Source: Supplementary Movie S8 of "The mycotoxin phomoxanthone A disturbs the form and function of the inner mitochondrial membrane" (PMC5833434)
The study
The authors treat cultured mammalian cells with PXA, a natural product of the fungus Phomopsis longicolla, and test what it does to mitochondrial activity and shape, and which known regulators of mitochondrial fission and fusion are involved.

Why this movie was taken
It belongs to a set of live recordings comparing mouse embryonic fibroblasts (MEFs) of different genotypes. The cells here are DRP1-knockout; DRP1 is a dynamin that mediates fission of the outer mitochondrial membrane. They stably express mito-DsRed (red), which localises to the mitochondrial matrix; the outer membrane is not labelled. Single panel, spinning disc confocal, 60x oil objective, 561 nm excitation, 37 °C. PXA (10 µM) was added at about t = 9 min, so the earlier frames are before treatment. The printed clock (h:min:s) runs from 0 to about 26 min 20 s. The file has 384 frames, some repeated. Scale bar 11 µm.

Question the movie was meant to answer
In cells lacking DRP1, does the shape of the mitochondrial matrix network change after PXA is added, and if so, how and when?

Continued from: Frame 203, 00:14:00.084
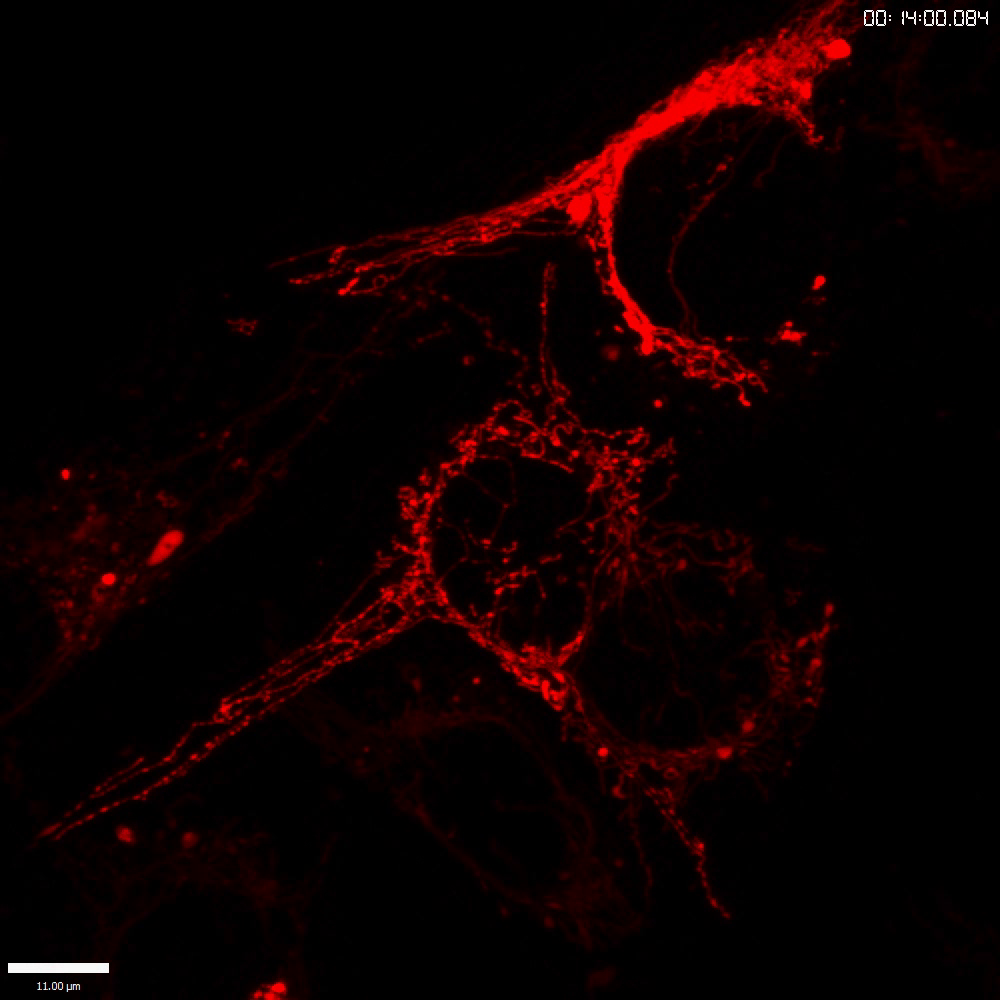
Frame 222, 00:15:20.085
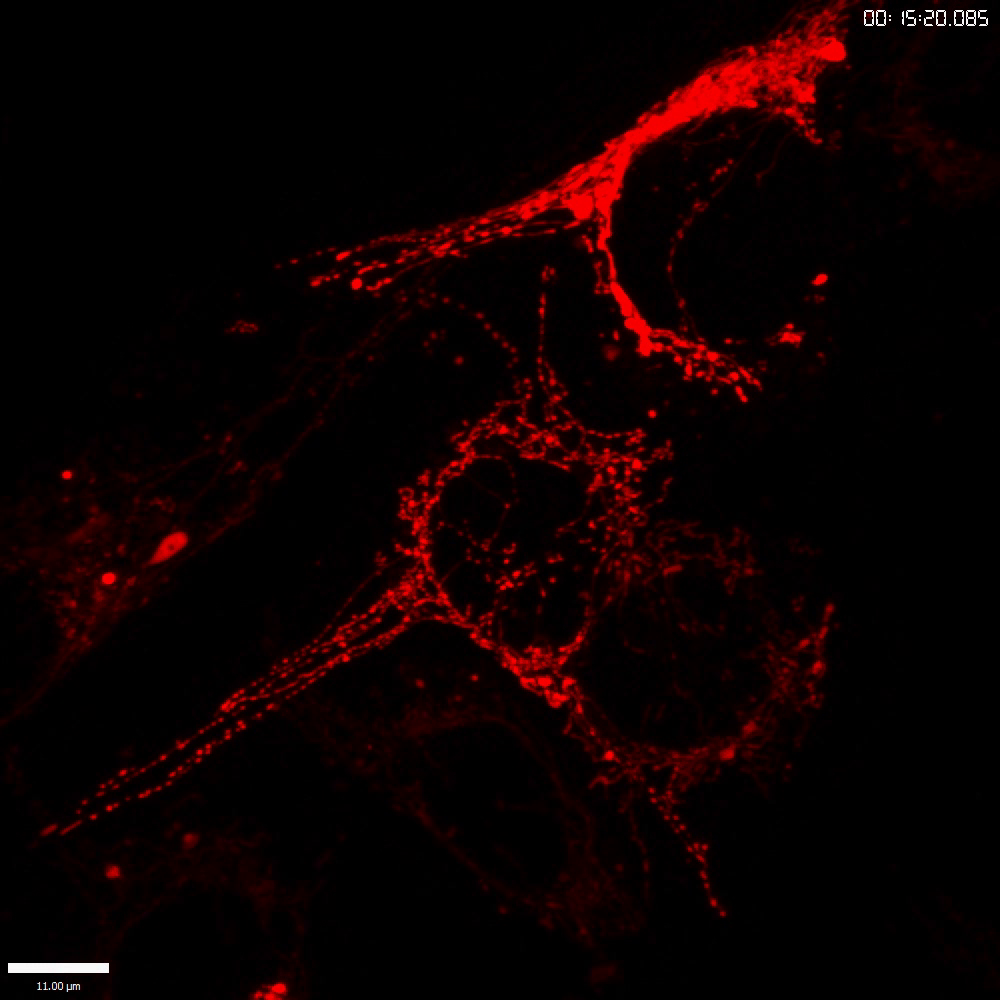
The DRP1-deficient cells are now holding their matrix constricted, so the response begins to meet the persistence test. The central cell does not recover as it did after 10:00: its beads last throughout these 80 seconds and sharpen into separate dots, roughly 1 µm apart, along its process and its strand toward the brightest cell. The dimmer cell's process also stays beaded. The brightest cell converts abruptly between 14:40 and 15:00, its process turning into rows of thick beads. By 15:20 some are elongated or partly rejoined, but the tubule crossing its nucleus has become dotted.

A switch within 20 seconds that still preserves the tubule paths suggests coordinated inner-compartment constriction, not many separate cuts through both membranes. Loss of membrane potential or ion imbalance could drive it. OMA1 cleavage of OPA1 might then hinder refusion, but it cannot be essential: in a companion recording, cells lacking OMA1 and YME1L1 also turn punctate about a minute after PXA. Dark gaps suggest matrix separation, but thin connections could go unresolved. Over the central nucleus one curved thread is now dotted while a forked one beside it stays continuous, and the very faint cells still hold tubules, so fragmentation is incomplete.

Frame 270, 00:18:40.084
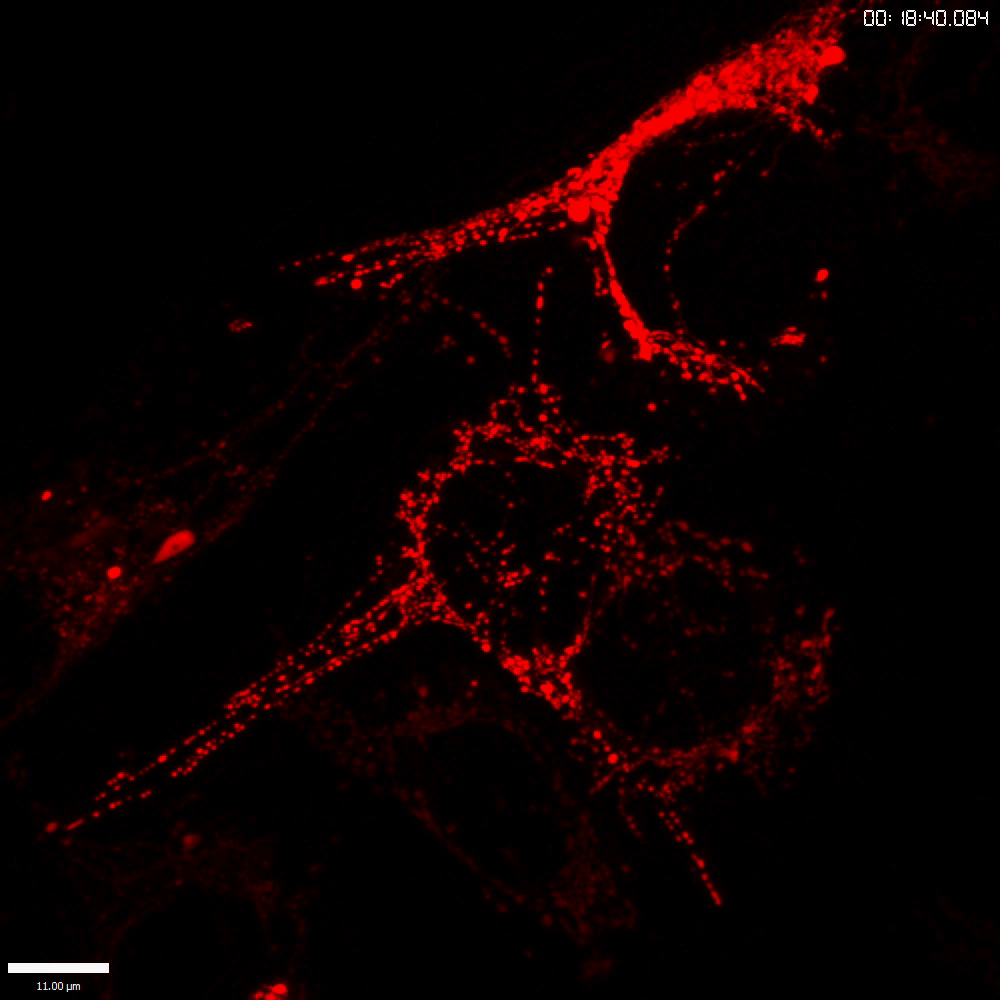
The better-labelled DRP1-deficient cells now keep their matrix fragmented, so the response meets both earlier criteria, persistence and spread. The central cell never recovers in these 200 seconds: its remaining short perinuclear tubules round up into dots, and the last forked thread over its nucleus becomes a faint row of dots by 18:40. The dimmer cell beside it also turns from tubular to punctate around its nucleus. The brightest cell lags, with partly rejoined segments in its process at 15:40–16:20 before clearer beading from about 17:00; some elongated pieces remain. The very faint cells lag most: one has turned partly dotted, and another still shows filaments at 18:40.

The dots still trace former tubules, and a small loop beside the central nucleus keeps its outline from 17:00 onward. Matrix pieces therefore probably stay held in place, perhaps inside a continuous outer membrane, as other work reports that PXA depolarises mitochondria and breaks up only the inner membrane (PMC7356042). Reduced remodelling might reflect ATP shortage at the motors. Sustained constriction fits lasting inner-membrane depolarisation better than the brief episodes before PXA, though no potential is reported here. Near the tip of the dimmer cell's process, two dots have drawn into a short rod by 18:20, so rejoining is not wholly blocked.

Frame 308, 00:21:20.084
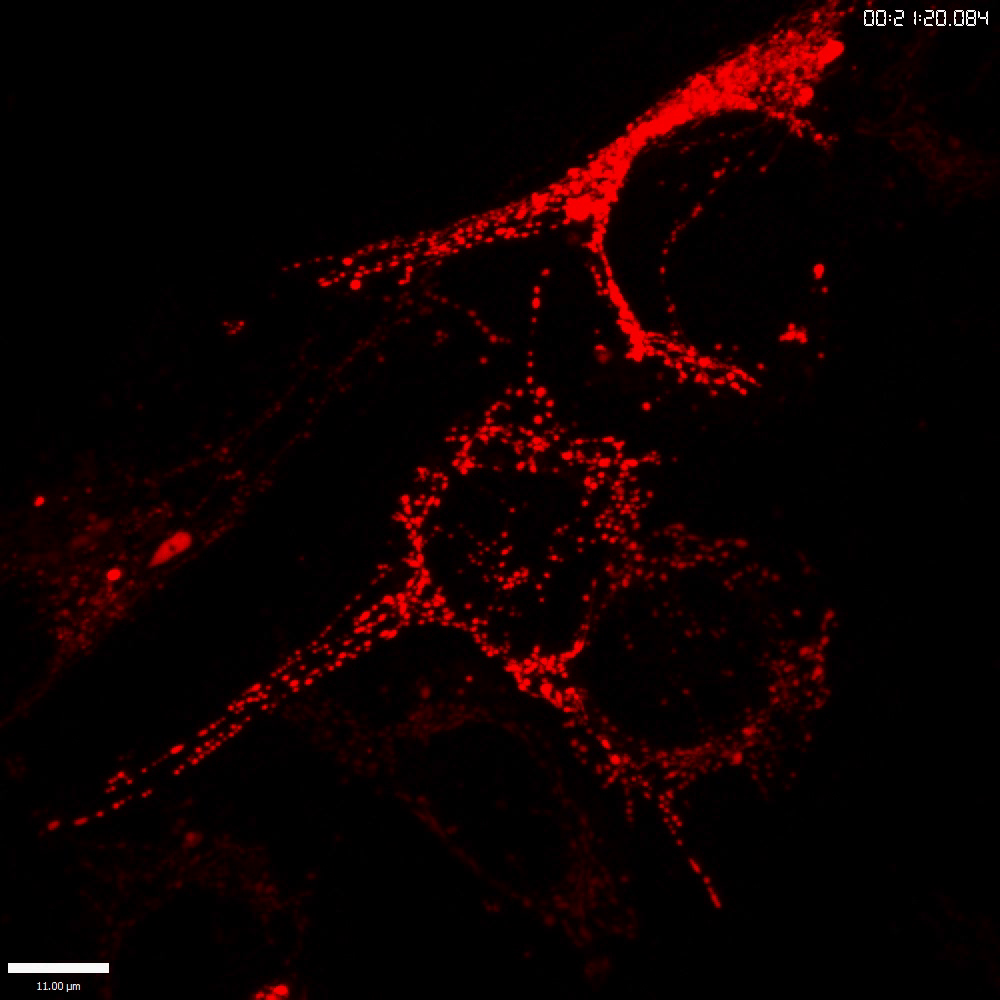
The DRP1-deficient cells keep their matrix fragmented for another 160 seconds, with no cell returning to tubules about 12 minutes after PXA. In the well-labelled cells the change is now slow coarsening rather than new breakup, and it is mainly perinuclear: along one rim of the central nucleus resolvable pieces fall by about a tenth and each becomes brighter, with clearer gaps, whereas the number in the long process does not change. Short lengths of tubule drawing into spheres, or neighbours joining inside a shared outer membrane, could do this; swelling and slight focus drift may contribute. The brightest cell's process, punctate throughout, hardly changes, while filaments in one of the faintest cells are breaking into grains, so cells still differ in timing.

The strand toward the brightest cell still holds its line of dots, whereas the small perinuclear loop and some rows over the central nucleus lose their outline. Local tethering is therefore loosening, although most pieces move only about 1 µm or less. Near the tip of the dimmer cell's process, separate dots have gathered into two short rods by 20:00, while a rod at the central cell's process tip has persisted throughout. Inner-membrane fusion is therefore perhaps not fully blocked, or some pieces were never quite separate.

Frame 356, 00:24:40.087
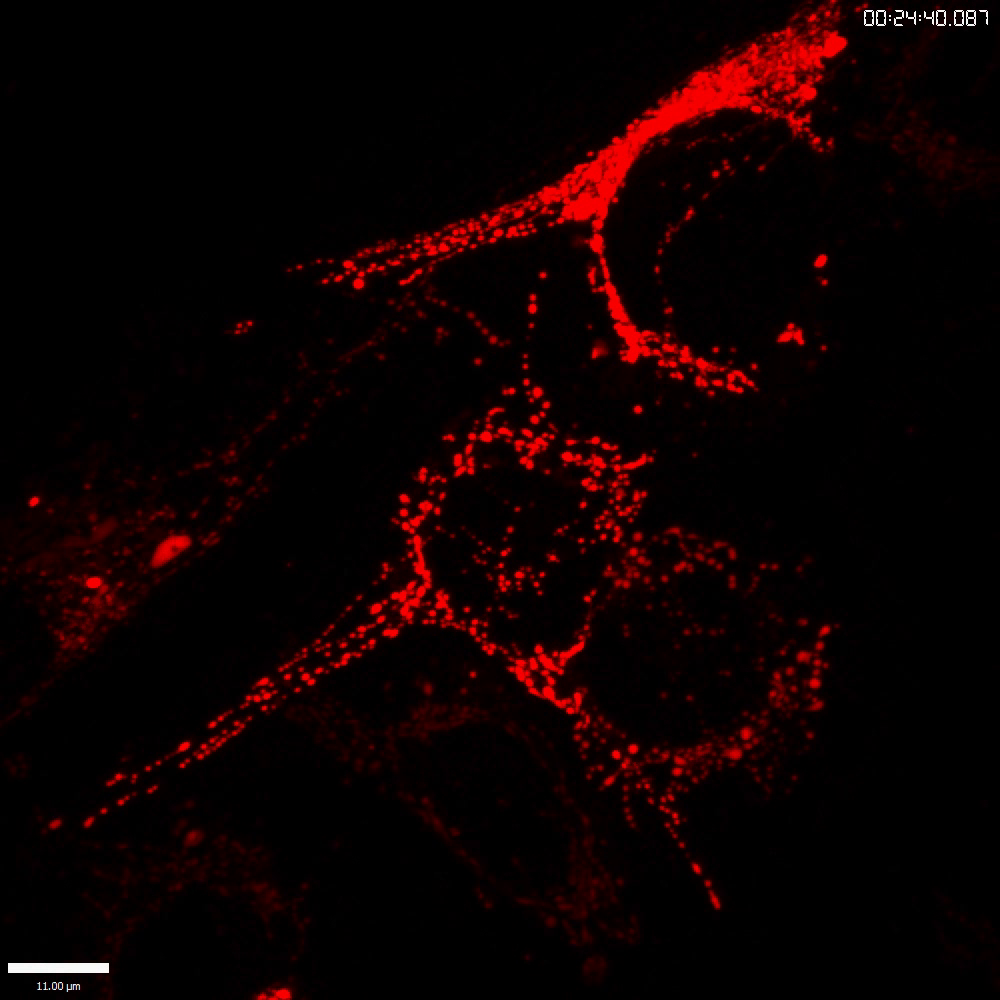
The DRP1-deficient cells still hold their matrix in fragments, nearly 16 minutes after PXA, and the slow coarsening continues. Along the upper rim of the central nucleus, resolvable pieces fall by a further seventh or so and grow brighter, with wider gaps, while the number in the long process stays the same. The dimmer neighbour becomes steadily more punctate, and by 24:40 one of the faintest cells, tubular until late, shows mostly dots. The change is gradual, unlike the abrupt breakup around 15:00, so a different process probably dominates now: rounding, osmotic swelling or gathering of pieces already formed.

Beside the central nucleus, some bodies now look like short, thick rods. If matrix pieces are truly joining, as near the tip of the dimmer cell's process, inner-membrane fusion is not fully blocked; tightly packed bodies below resolution would look the same. Some small dots could also have left focus.

The strand toward the brightest cell keeps its line of dots, displaced by less than about 1 µm, as does the one crossing that cell's nucleus. These pieces remain tethered, consistent with a shared outer membrane or with stalled transport. No cell rebuilds its long tubules.

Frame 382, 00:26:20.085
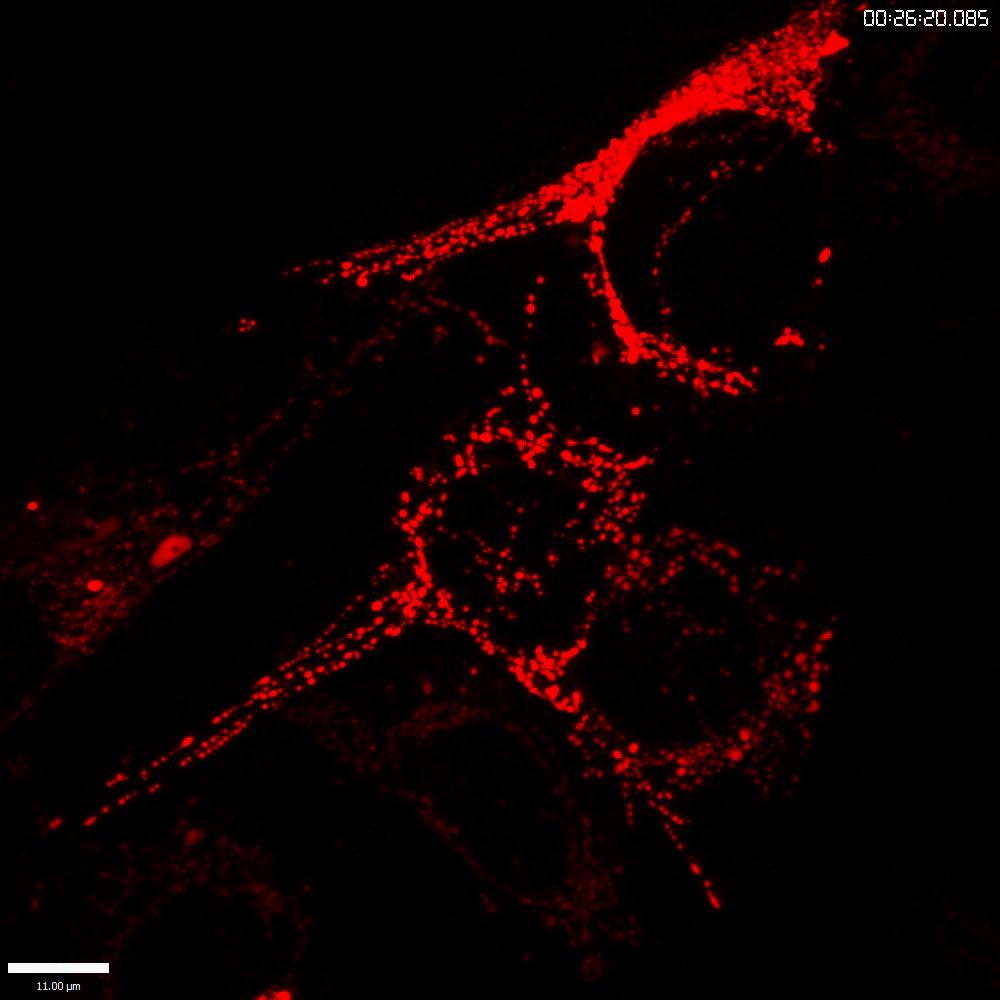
The DRP1-deficient cells end the recording with their matrix still in fragments, about 17 minutes after PXA, and little changes in this last 100 seconds. Pieces in the central cell mostly shift by less than 1 µm, and the dotted strand toward the brightest cell stays in line. The coarsening is now barely detectable, so the system seems close to a new steady state. Short rods remain in the processes, and no cell rebuilds tubules. Even the very faint cells, which kept filaments longest, are largely dotted where they can be resolved.

Before PXA, the brightest cell beaded twice and the dimmer cell once, each recovering in under a minute; afterwards, the central cell stayed uneven from about 12:00, and by 14–15 minutes beading had spread between cells and stopped reversing. The matrix can therefore fragment without DRP1, though not instantly and not completely. Preserved tubule paths favour inner-compartment constriction, in line with reports that PXA breaks up only the inner membrane (PMC7356042), but this movie leaves the outer membrane unlabelled. Depolarisation is unmeasured here, and OPA1 cleavage seems dispensable, since companion cells lacking OMA1 and YME1L1 also fragment. Without a vehicle-treated recording of this genotype, light stress is not excluded.

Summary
Fibroblasts shape their mitochondria by balancing fusion against fission. Without DRP1, fusion goes largely unopposed, and at 0:00 mito-DsRed fills long, mostly smooth matrix tubules that run along cell processes and around nuclei. Before PXA these tubules bend, loop and fold, and they bead briefly in two cells, the dimmer neighbour at 3:40 and the brightest cell at about 5:20 and 6:40–7:00, recovering in under a minute. After PXA (about 9:00), the central cell beads at 10:00 but is mostly smooth again by 10:20, and a very faint cell does the same at 11:00. From about 12:00 the central cell's tubules stay uneven; by 14:00 beading appears in several cells, and at 15:00 the brightest cell converts within 20 seconds. By 18:40 dots trace the former tubule paths in the better-labelled cells, while the faintest cells follow later. Pieces around the central nucleus then slowly become fewer and brighter, and no cell rebuilds its tubules by 26:20. The preserved paths favour constriction of the inner compartment, probably inside a largely continuous outer membrane. Other work reports that PXA releases mitochondrial calcium, depolarises mitochondria and breaks up only the inner membrane (PMC7356042); none of these is measured here.

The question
Yes: the matrix network changes from long tubules to separate-looking dots, so its fragmentation does not require DRP1. The network is still tubular at 11:40, beads in several cells at 14:00, and is widely and persistently punctate by 18:40 and through 26:20. The beading at 10:00 reversed; lasting unevenness in the central cell began about three minutes after addition and clear fragmentation at about five to six minutes, with the brightest and faintest cells lagging and some short rods remaining.

The movie answers the shape and timing clearly, but the cause only partly. Cells beaded before PXA, and no vehicle recording of this genotype exists to exclude light stress. In companion recordings, a wild-type cell imaged for five minutes with vehicle stayed tubular, the apparently same cell fragmented within about a minute of PXA, and a cell lacking OMA1 and YME1L1 fragmented about a minute after addition. These support a drug effect that does not need OPA1 cleavage by those proteases. Outer-membrane division and full matrix separation cannot be judged.

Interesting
1. Matrix tubules beaded and recovered before PXA, in one cell at a time (3:40, 5:20, 6:40–7:00). Drp1-knockout fibroblasts are known to show reversible inner-compartment constriction, which calcium entry drives in neurons (PMC5472732); PXA may prolong it. I am confident of the beading and unsure of the trigger. Test: image a calcium sensor and a potential dye with the matrix marker, varying light dose and calcium chelation.

2. The lasting response took about five minutes here but about half a minute to a minute in the wild-type companion cell. DRP1 might speed matrix breakup, or the drug may simply have arrived more slowly; one recording of each cannot tell. Test: repeat with controlled perfusion in both genotypes, labelling the outer membrane to see whether it stays continuous around the dots, which kept the former tubule paths for minutes (18:40, 26:20).

3. After breakup, pieces along the central nucleus fell by about a fifth and brightened (18:40 to 26:20), and dots at the dimmer cell's process tip gathered into rods (17:40 to 20:00). This could be rounding, swelling or residual fusion; I am moderately sure, since focus drift could contribute. Test: z-stacks for volume, photoactivated matrix protein for mixing, and OPA1-deficient cells.

